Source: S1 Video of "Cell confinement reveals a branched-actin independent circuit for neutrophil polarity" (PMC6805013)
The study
The authors use human neutrophil-like cells (HL-60 cells differentiated with DMSO, dHL-60s). They knock out components needed to assemble branched actin (the WAVE complex or Arp2/3) and change the cells' mechanical surroundings, to ask how branched actin contributes to cell polarity and movement.

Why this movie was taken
It is the wild-type reference for comparison with knockout cells. Unedited dHL-60s sit unconfined on fibronectin-coated glass in uniform chemoattractant (10 nM fMLP), so there is no gradient to follow. Imaging is transmitted-light DIC at 37 °C, with no fluorescent marker; the grey relief shows optical contrast, not true height. Single panel, with several cells in or entering the field. The printed clock (mm:ss) runs from 00:00 to 04:10 over 51 frames, about 5 s apart. Scale bar 10 µm.

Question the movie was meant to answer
What shape do wild-type cells take on an adhesive surface in uniform chemoattractant, what kind of protrusions do they make and where on the cell, and do they move?

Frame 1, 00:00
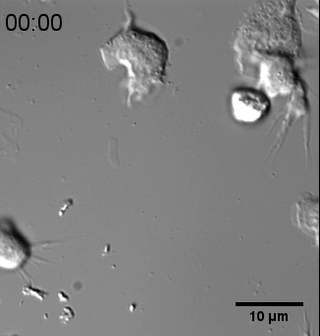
These neutrophil-like cells turn actin assembly into movement. fMLP binds formyl-peptide receptors, whose Gi signalling activates Rac; Rac switches on the WAVE complex, which drives Arp2/3 to branch new filaments off old ones. That branched network, known from other work, pushes the membrane out as a broad, thin lamellipodium, while RhoA and myosin II contract the rear and integrins grip the fibronectin. Because the fMLP is uniform, any front must arise from the cell's own feedback, not from an outside gradient. This wild-type movie sets the reference for cells lacking WAVE or Arp2/3.

The cells are already in several states of adhesion. The upper-middle cell is spread, with a granular body, thin sheet-like margins on one side and a narrow process on another, so it is already asymmetric. A large, well-spread cell near the top overlaps or touches a thicker cell body, and long, thin strands trail from this group. Similar strands radiate from the thick cell at the left edge; they are probably retraction fibres, membrane still stuck where the cell withdrew, though filopodia are possible. Beside the group, a compact, steep-sided cell is barely spread and shows no clear lamellipodium. One frame cannot tell which edges are advancing.

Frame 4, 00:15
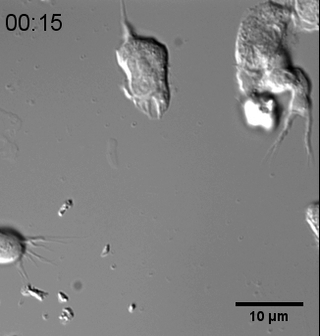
The upper-middle cell is settling on one front. Its sideways-facing sheet withdraws by about 2 µm within 15 s, while the margin opposite the narrow process pushes out, by up to about 5 µm where it fills a former notch, and becomes a broad fan with rib-like folds or bundles. That speed and shape fit Rac–WAVE–Arp2/3-driven branching, though DIC cannot show the molecules. With no gradient, the fronts probably compete for shared activators, membrane or tension, so one grows as the other collapses. The body shifts about 1 µm toward the fan and the narrow process draws out behind it, so this process is the rear, still gripping the fibronectin.

The left-edge cell rounds and withdraws while its strands stay stretched across the glass, which strengthens the retraction-fibre reading. In the group, the large cell's sheet advances to the compact cell, which shifts about 2 µm and becomes lobed; it may be pushed, or contracting by itself.

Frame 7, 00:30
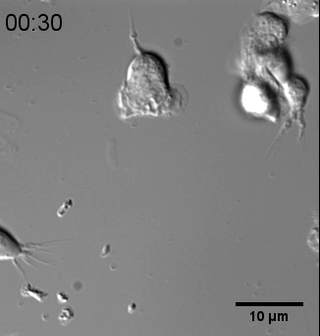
The upper-middle cell now advances mostly by broadening its front and pulling up its rear. Thin new sheets push out from both flanks of the fan, the later one by about 2 µm in 10 s, making the front roughly 10 µm wide, while its central edge gains almost nothing. A narrow central projection appears but is gone by 00:30; its blur suggests that it lifted off the glass instead of adhering. Lumpy ruffles replace the ribs, so branched assembly probably continues where the edge folds back. The rear of the body moves about 2.5 µm forward, narrowing into a dome. The tail thins and its tip, out of view until now, is drawn into the field, consistent with myosin contraction freeing rear adhesions. A bead exposed behind the body stays fixed on the glass as the cell leaves it, so it is shed membrane or a stuck particle, not a swelling carried by the tail.

In the group, the large cell's margin withdraws and blurs. The compact cell, carried slightly outward with the sheet, rounds up and returns about 3.5 µm as the sheet retreats, favouring mechanical coupling over independent contraction. The left-edge cell tapers as it leaves, its strands still anchored.

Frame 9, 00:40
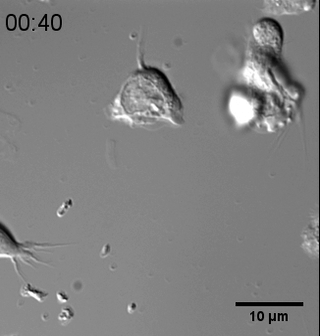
The upper-middle cell is now translocating: front and rear advance together. Its rear moves about 2 µm in 10 s, while the central edge, stalled earlier, gains roughly 1.5 µm and carries a faint new sheet beyond its ruffles. The body fills the flank sheet that appeared last, leaving a pointed corner, and the opposite flank spreads. Branched actin probably extends the margin first, with cytoplasm following under rear contraction. The tail swings sideways and blurs as its tip comes in by about 2.5 µm, so its far adhesion has probably released. The bead beside it stays where it was on the glass.

In the group, a ruffled sheet emerges beside the compact cell, which shifts about 2 µm outward, again favouring pushing; a faint out-of-focus sheet probably extends above the glass. The neighbouring thick body stretches along the large cell as its lobe withdraws, leaving finer strands, as retraction fibres should. A ruffled cell advances in from the right edge.

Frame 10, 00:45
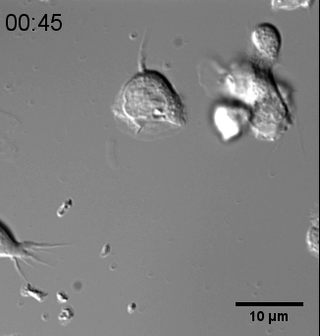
The upper-middle cell turns its ruffled front into a flat, spreading lamellipodium. The central edge advances about 1.5 µm in 5 s while the rear gains only about 0.5 µm, so protrusion now outruns retraction. The lumpy ruffles give way to a smooth crescent with one remaining fold; branched actin is probably pushing a sheet that is now better supported by the glass. The tail stays roughly 6 µm long while its tip creeps in with the body, by about 0.3 µm, as expected of a freed tail that trails rather than anchors.

In the group, the faint sheet extends about 2 µm and sharpens, suggesting it is settling toward the glass. The compact cell shifts 2–3 µm outward, still joined to the group, so pushing remains likely. A lobe beside it advances about 1 µm toward the retraction fibres as an adjacent flank retracts. The rounded body follows inward behind a narrow neck, perhaps as the rear of the large cell rather than a separate neighbour.

The right-edge cell reverses, withdrawing nearly 1 µm, so its advance was short-lived.

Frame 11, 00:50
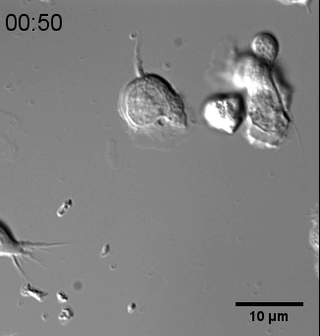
The upper-middle cell keeps pushing its lamellipodium while turning it toward the group. Its central edge gains about another 1.5 µm in 5 s, and a new sheet spreads from the flank facing the group, while the opposite pointed corner rounds off and withdraws nearly 1 µm. Branched assembly is probably shifting along the front, since no gradient favours either side. The rear follows by only about 0.6 µm, and the tail bends as it trails behind at almost constant length.

In the group, the large cell now looks polarised: its lobe advances about 1 µm with a ruffled, granule-poor rim, while the rounded body moves in by about 1.4 µm. This coordination strengthens the reading of that body as its rear. The faint side sheet blurs and pulls back, so it was not settling on the glass as I suggested. The compact cell still moves outward, about 1.5 µm, although that sheet is withdrawing, which weakens pushing by the sheet as the explanation; its own contraction or the neighbouring body may move it.

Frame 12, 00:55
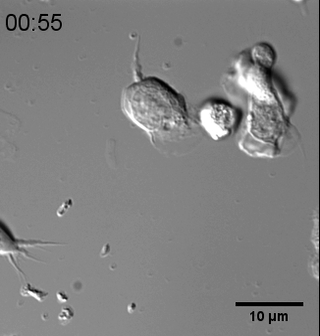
The upper-middle cell is turning, by growing one side of its lamellipodium while dismantling the other. Its sheet sweeps 1–2 µm toward the compact cell, appearing to reach it, and granular cytoplasm fills in behind. The opposite flank sheet collapses in the same 5 s, leaving a narrow ridge, probably folded or still-anchored membrane. This pairing fits branched assembly shifting along a self-organised front while contraction clears the losing side. The rear gains only about 0.5 µm, and the tail tip comes in by nearly 1 µm, so the tail is being drawn along rather than holding the cell.

The large cell crawls as a unit: its ruffled front and rounded rear each advance about 1.4 µm, supporting that assignment. A very thin new sheet also fans out from its front flank, beside the retraction fibre. The out-of-focus side sheet draws in about 2 µm.

The compact cell moves another 1.2 µm, and a gap now separates it from the large cell. Continued pushing is therefore unlikely; it may be moving itself or, given fine strands toward the upper-middle cell, being pulled.

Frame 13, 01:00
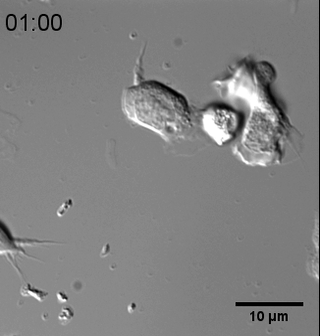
The large cell's rear now catches up with its front. The rounded body moves in by about 2.7 µm in 5 s, roughly twice its previous step, while the ruffled front gains about 1.3 µm, so the cell shortens. This probably reflects myosin-driven contraction combined with release of rear adhesions. A side sheet re-extends about 1.5 µm as a pointed, folded ruffle. It joins the smooth, thick body that lies across the large cell and has been withdrawing from the retraction fibres on the far flank, so it is probably the front of that second cell, not a competing front of the large one.

The upper-middle cell continues to turn, but its central edge stalls and becomes wavy. The losing flank withdraws another 1.5 µm or so and its ridge disappears into a smooth margin, while granular cytoplasm advances almost 1 µm toward the compact cell. The tail tip shifts about 1.5 µm while the tail barely shortens, so it still trails freely.

The compact cell moves only about 0.7 µm, slightly away from the upper-middle cell, which weakens my suggestion that it is pulled that way. The large cell's front flank spreads back toward it, narrowing the gap.

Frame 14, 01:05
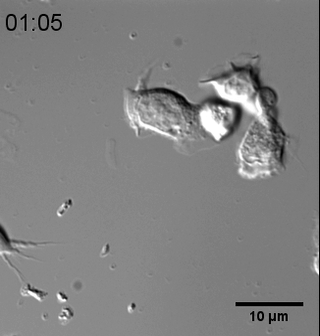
The group is separating into two opposed protrusive regions joined by a narrow, stretched bridge. The granular region advances its ruffled front by nearly 2 µm in 5 s, while the former side sheet becomes a triangular, spread body with its own thick centre, a sharp corner and faint new sheets reaching the opposite way. The thick centre, and the thick body that had lain across the large cell, favour a second cell crawling out from the overlap over one cell with two competing fronts. The rounded body slides about 3.5 µm to lie beside the bridge, following the granular front, as the large cell's rear should.

The upper-middle cell completes much of its turn: granular cytoplasm fills in up to the compact cell, and the body leaves its old flank by over 1 µm, exposing a pleated, probably anchored margin. Its rear gains about 1 µm and the tail shortens and fades, as contraction would produce. The compact cell reverses about 0.7 µm, partly toward this neighbour, so pulling is possible again.

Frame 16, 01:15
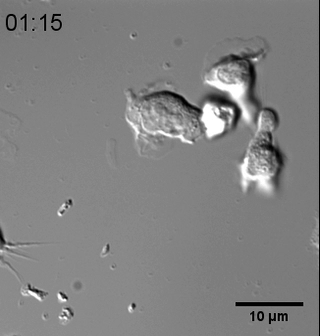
The group resolves into two cells crawling apart, as I suspected. The triangular cell fuses its sharp corner and patchy sheets into one smooth lamellipodial arc, advancing 2–3 µm in 10 s, the shape expected of a continuous Arp2/3-branched edge. Its bridge becomes a smooth tapering tail, nearly or fully detached from its neighbour. The granular cell pulls its rounded body, its rear, forward by about 3 µm on a granular neck, probably by myosin contraction, and straight, fine retraction fibres now stretch back from that rear. Its front gains about 2 µm but splits into blurred prongs, probably lifting off the glass.

The upper-middle cell does not complete its turn. The sheet near the compact cell withdraws to a sharp margin while a new fan spreads about 3 µm from the flank that had been losing, so its front is still relocating without a gradient. The old tail collapses, and low ruffles now lie there. The compact cell reshapes in place, so the separating pair is no longer moving it appreciably.

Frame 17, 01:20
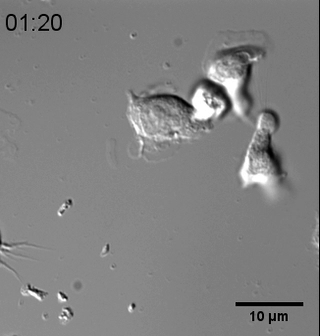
The upper-middle cell is committing to its new front: granular cytoplasm moves nearly 1 µm into the flank fan, whose thin rim advances roughly 0.5 µm, while the opposite margin draws in slightly. A stiff fold crosses the fan and a small sheet spreads beyond it. The margin near the compact cell, which had withdrawn, pushes out again by about 1.5 µm, so the competition between fronts is unresolved.

The compact cell jumps about 2.8 µm in 5 s toward the triangular cell and now touches it. Because it stays rounded, without a visible lamellipodium, it is probably being displaced by the re-extending sheet or pulled by its new neighbour, though its own contraction is possible.

The triangular cell's lamellipodium gains about 1 µm as its tail shortens; a thin tether still runs toward the granular cell, so they had not fully detached. The granular cell's neck broadens but its front barely advances. One blurred prong shrinks while another shifts sideways, suggesting poor support from the glass.

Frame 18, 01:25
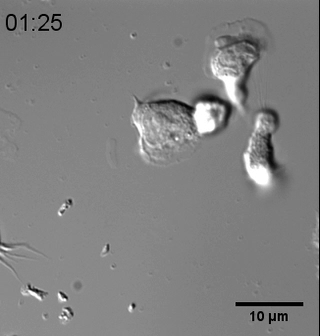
The upper-middle cell has now largely settled the competition in favour of the fan. Granular cytoplasm fills roughly 2 µm of it in 5 s, the stiff fold merges into a smooth margin, and the thin rim gains only about 0.5 µm. The margin opposite withdraws by nearly 1 µm as its low ruffles vanish, and the edge beside the compact cell retreats about 1.5 µm. Contraction of the losing sides is probably driving cytoplasm into a sheet that branched actin had already laid down.

The compact cell leaves the triangular cell, moving about 2 µm with its upper-middle neighbour. Adhesion to that neighbour, probably towing it, now explains its motion better than pulling by the triangular cell.

The triangular cell advances its lamellipodium and body together by 1.5–2 µm, while its tail narrows and the tether fades; the tail end is out of focus, so a remaining link to the granular cell cannot be excluded. The granular cell instead stalls: its prongs collapse into one thick, narrow end, as expected if they lacked support from the glass, and its rear stays put.

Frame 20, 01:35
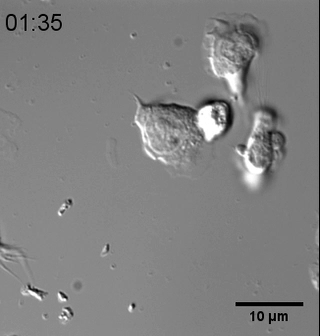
The upper-middle cell keeps its fan as the front but steers it back toward the side carrying the compact cell. A thin, granule-poor sheet spreads about 2 µm there in 10 s, first wavy and then smoother, while the opposite margin draws in by 1–2 µm to a sharp, segmented edge and the anchored rear spike lengthens. Branched assembly is probably moving along the front as contraction clears the losing side, so the competition was less settled than I said. The compact cell shifts about 1 µm with it, supporting towing.

The triangular cell translocates steadily: its front and tail tip advance about 1 and 1.5 µm, and its rim becomes scalloped.

The granular cell changes mode. A 1.5 µm spherical bud appears on one flank within 5 s, then larger rounded bulges on the other as its thick end shrinks. These are probably blebs, driven by contractile pressure, though lifted ruffles are possible.

The left-edge strands shorten and swing, consistent with retraction fibres releasing.

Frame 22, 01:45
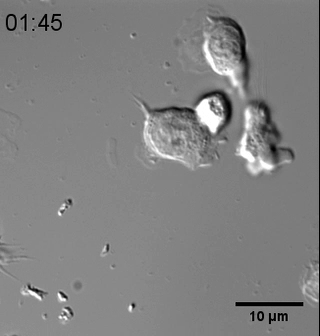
The triangular cell swings its front sideways without a gradient to steer it. A very thin lamellipodium spreads from one flank by about 2 µm in each 5 s, while the other flank holds at first and then draws in about 2.5 µm. The body becomes a smooth dome and the tail stays put, so this is turning rather than translocation. Branched actin is probably building the new side as myosin contraction gathers the losing one.

The upper-middle cell loses its recent sheet. A fold crosses it, then it collapses to short, stiff ridges, probably buckled or still-anchored membrane, while a new sheet emerges 1.5–2 µm beyond the opposite margin. The compact cell moves about 1 µm away from the collapsing front, which weakens towing.

The granular cell swells a rounded lobe that gives way within 5 s to a square-ended flap. That shape suits a lifted ruffle better than a bleb, so I was too confident in blebbing.

The right-edge cell advances again, by about 1.5 µm.

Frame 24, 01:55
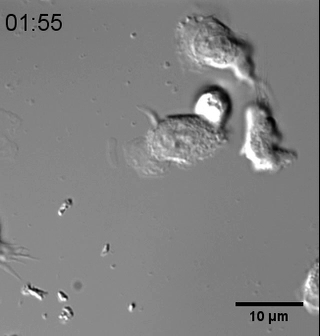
The triangular cell completes its turn by moving its body into the sheet it had already built. Its thin lamellipodium barely gains ground, while granular cytoplasm fills about 2–3 µm of it, mostly in the last 5 s. The tail tip comes forward by 2–3 µm and swings roughly opposite the new front. Branched actin probably laid down the sheet first; myosin contraction and rear release then let the body follow. A curved strand still reaches from its tail to the granular cell's rear, so separation is incomplete; the straight, parallel strands there rise from the granular cell itself and are its own retraction fibres.

The upper-middle cell turns the opposite side into its front: the new sheet widens and advances about 2 µm, the stiff ridges vanish, and the losing flank draws into a tapered rear beside the compact cell. The old spike's base moves inward as it bends. The compact cell rounds up on a narrow stalk, shifting slightly away, so contact persists without clear towing.

The granular cell absorbs its basal lobe, and its flap becomes rough-edged, further favouring a ruffle. The right-edge cell reverses again.

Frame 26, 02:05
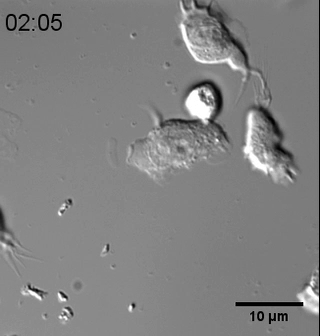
The triangular cell abandons the front it had just filled. Its thin lamellipodium stiffens into an angular margin by 02:00, then retracts to a smooth, taut edge at 02:05, while finger-like folds rise at the end opposite the tail and a faint sheet spreads from the far flank. Branched assembly has probably shifted again, with contraction clearing the old side, so the turn I called complete was temporary. The body moves about 1 µm away from its forked tail, whose drawn-out strands, one still running to the granular cell, are probably retraction fibres.

The granular cell restarts: its narrow flap broadens into a ruffled front that reaches 2–3 µm farther out, while its rear gains only about 0.5 µm.

The upper-middle cell's front also weakens. Granular cytoplasm enters the sheet as its edge folds and draws in slightly, and its tapered end broadens, with a faint new sheet beneath. Calling that end a settled rear was premature. The compact cell shifts about 1.5 µm, mostly in the last 5 s, keeping only a narrow contact.

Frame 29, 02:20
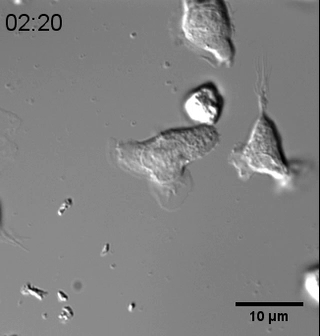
The triangular and granular cells finally separate. By 02:10 the triangular cell's forked tail has let go and curled into a slack loop, and by 02:20 the cell has reeled it into a blunt end and moved a further 2 µm or so away. Stored tension and myosin contraction probably drive that retraction. The fine, straight strands stay on the glass behind the granular cell, confirming that they are its own retraction fibres.

The granular cell now has a clear front–rear axis: its blunt rear tapers to a tail while its front widens, spreading a ruffled sheet about 2 µm sideways; its opposite corner blurs, probably lifted off the glass.

The upper-middle cell splits its protrusion. A rounded, granule-free lamellipodium grows 3–4 µm from the margin facing away from the compact cell as the older end advances 1.5–2 µm. The faint sheet near the compact cell vanishes and that end becomes smooth and blunt, probably the new rear. The compact cell barely moves.

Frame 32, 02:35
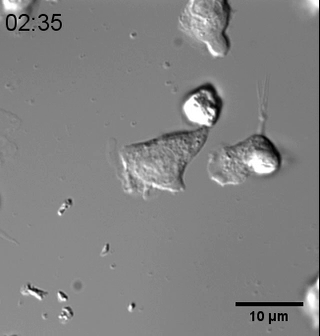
The granular cell is turning about 90° by turning its side sheet into the main front, so the axis I called clear was temporary. That sheet broadens and advances about 3 µm toward the upper-middle cell, and granular cytoplasm fills it. The lifted corner on the losing side collapses between 02:25 and 02:30 into a steep, rounded body. Branched actin probably spreads the supported side while myosin contraction gathers the unsupported one. The old tail's base is drawn in about 3 µm, yet its retraction fibres stay on the glass.

The upper-middle cell merges its two protrusions. The granule-free lamellipodium persists to 02:25, then collapses by 2–3 µm to a sharp-cornered margin, while cytoplasm and ruffles fill the gap between the two lobes, giving one broad front. Its blunt end narrows to a point at the compact cell, supporting that end as the rear; the contact may hold it, although the compact cell barely moves.

The triangular cell continues to leave, its tail end moving about 1 µm and becoming waisted.

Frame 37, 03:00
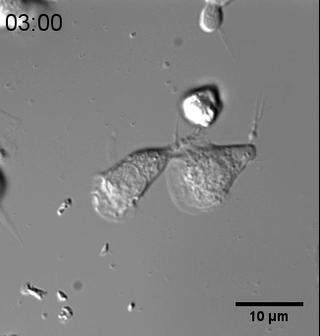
Both central cells now translocate with sustained fronts, despite the uniform fMLP. The granular cell completes its turn: from 02:45 a smooth, granule-free lamellipodium spreads as a crescent up to 2 µm deep, and its edge gains about 6 µm overall. Granular cytoplasm follows as the steep body flattens and vanishes by 03:00, leaving a fan with a narrow rear, about 3.5 µm forward. Branched actin is probably extending a supported sheet while rear contraction drives the body in. Its old tail fibres separate, shorten and swing, so some anchors have probably released.

The upper-middle cell elongates. Its losing corner disappears by 02:45; its front stays heavily ruffled, with a blurred projection that is soon lost, then smooths into a rounded margin about 4 µm ahead. Its rear draws about 6 µm from the compact cell, leaving beaded strands stretched between them. That cell stays put under this pull, so towing now looks unlikely.

The granular cell's sheet reaches this rear, while the triangular cell departs on a narrow, rounded tail trailing a fibre.

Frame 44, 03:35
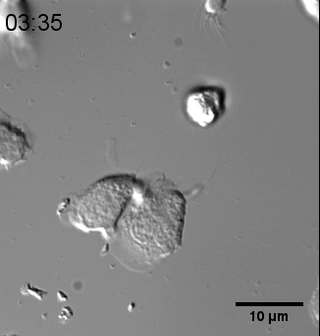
The granular cell now crawls persistently, covering roughly 10 µm in 35 s (near 17 µm/min) without a gradient to follow. Its front advances fairly steadily, while its rear moves fastest between 03:05 and 03:25 as the tail fibres swing and follow the body, suggesting that rear adhesions give way under myosin tension. The lamellipodium is heavily ruffled around 03:20, then smooths into a granule-free crescent by 03:30, as expected of branched actin spreading on supported glass. A scalloped sheet also appears beside the rear, so protrusion is not exclusive to the front.

The upper-middle cell loses its strands to the compact cell by 03:10 and rounds its rear, carrying a blurred knob, probably tail membrane lifted off the glass. The compact cell does not recoil when they go, so they were not holding it under appreciable tension. The two crawling cells press along a straight interface. By 03:35 the upper-middle cell's leading sheet has collapsed to a steep, notched edge while its far flank extends; its neighbour may be crowding it.

The triangular cell's rear halts at the field edge from about 03:20, with retraction fibres fanned behind it, and a ruffled cell enters from the left.

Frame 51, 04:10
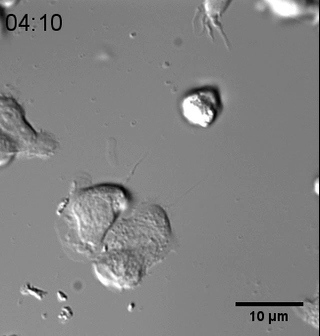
The granular cell loses its flat leading edge, so the persistence I noted was temporary. Its smooth lamellipodium advances until about 03:45, collapses to a pointed margin by 03:50, then is replaced by a smaller sheet that thickens into a steep lobe by 04:10. Overall the front gains only about 2.5 µm while the rear draws in about 4.5 µm, consistent with myosin contraction outlasting supported Arp2/3-driven spreading.

From 03:45 a very thin sheet spreads from the junction along the upper-middle cell's steep edge, reaching about 3 µm beyond it. Its outline at first runs without a break into the granular cell's edge, so it may be that cell's sheet sliding beneath its neighbour; a new lamellipodium of the upper-middle cell remains possible, since DIC cannot assign it. The upper-middle body barely moves. A fibre at its rear lengthens because its tip moves about 2 µm outward, so it is extending or settling into focus, not being left behind by withdrawal.

The left cell extends a lamellipodium about 4 µm by 04:00, which then narrows. The triangular cell's retraction fibres thicken into prongs.

Wild-type cells therefore move on broad, thin lamellipodia, repeatedly rebuilding their fronts without a gradient.

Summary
These cells turn uniform fMLP signalling into movement through self-organised polarity. From other work, receptor–Rac–WAVE–Arp2/3 signalling branches actin to push the front, while RhoA–myosin II contracts the rear and integrins grip the fibronectin. The movie shows the resulting shape changes, not the molecules. The upper-middle cell has a fan opposite a tail by 00:15 and a smooth lamellipodium by 00:45, then relocates its front repeatedly from 00:50 to 02:35. It nevertheless ends roughly 23 µm from its start. The group resolves by 01:15 into two cells that had overlapped from the start. The triangular cell turns twice, and its tail lets go at 02:10. The granular cell stalls with lifted ruffles at 01:25, restarts by 02:05, turns about 90° by 02:35–03:00 and crawls near 17 µm/min until 03:35. It touches the upper-middle cell from about 03:00, and loses its flat edge by 03:50. Typically a thin sheet spreads first, granular cytoplasm fills it, and the rear releases, leaving retraction fibres.

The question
The movie answers it clearly for shape, protrusion and movement. Most wild-type cells are spread and asymmetric, often fan-shaped, with a broad, thin, granule-poor lamellipodium that ruffles at the front and a narrower rear with a tail or retraction fibres. Frames 00:50, 01:20 and 02:45–03:35 show this best. Leading edges are sheets; the long spikes mostly mark withdrawing edges, and no sustained advance is led by filopodia. Cells do move, but fronts switch sides (00:55–02:35). The compact cell is an exception: rounded, with no visible lamellipodium and little clear self-propulsion; it hardly moves after 02:10. This movie alone cannot show that branched actin causes these sheets. The companion WAVE-null movie, where cells carry narrow spikes and no comparable broad sheet is evident, supports it, but few cells are sampled.

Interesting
1. Fronts that blur off the glass often fail: the granular cell's prongs collapse at 01:25 and its lifted corner at 02:25–02:30. Adhesion may stabilise a front. I am only weakly sure: DIC blur shows height indirectly, sharply focused sheets also fail (01:45, 02:05), and the triangular cell's front began as a blurred sheet at 00:40–00:55 before spreading. Interference reflection or TIRF imaging, with graded fibronectin, would test it.

2. Sheets can form without committing the cell: the triangular cell fills its new sheet by 01:55, then abandons it by 02:05. The sequence is clear, the mechanism a guess. Other work on neutrophils offers two candidates: membrane tension acting as a long-range inhibitor of rival fronts [PMC4900667], and local Rac inhibition that destabilises a leading edge in HL-60 cells [PMC10553818]. Imaging active Rac while measuring membrane tension or locally activating Rac would separate these.

3. Two crawling cells flatten against each other and stay together (about 03:00–04:10), and both lose their flat fronts while in contact. This could be crowding or contact-dependent inhibition; remaining together argues against simple repulsion. Confidence is low, since isolated fronts collapse too. Comparing front lifetimes in many colliding and isolated cells, with membranes labelled in two colours to assign the thin sheet, would test it.

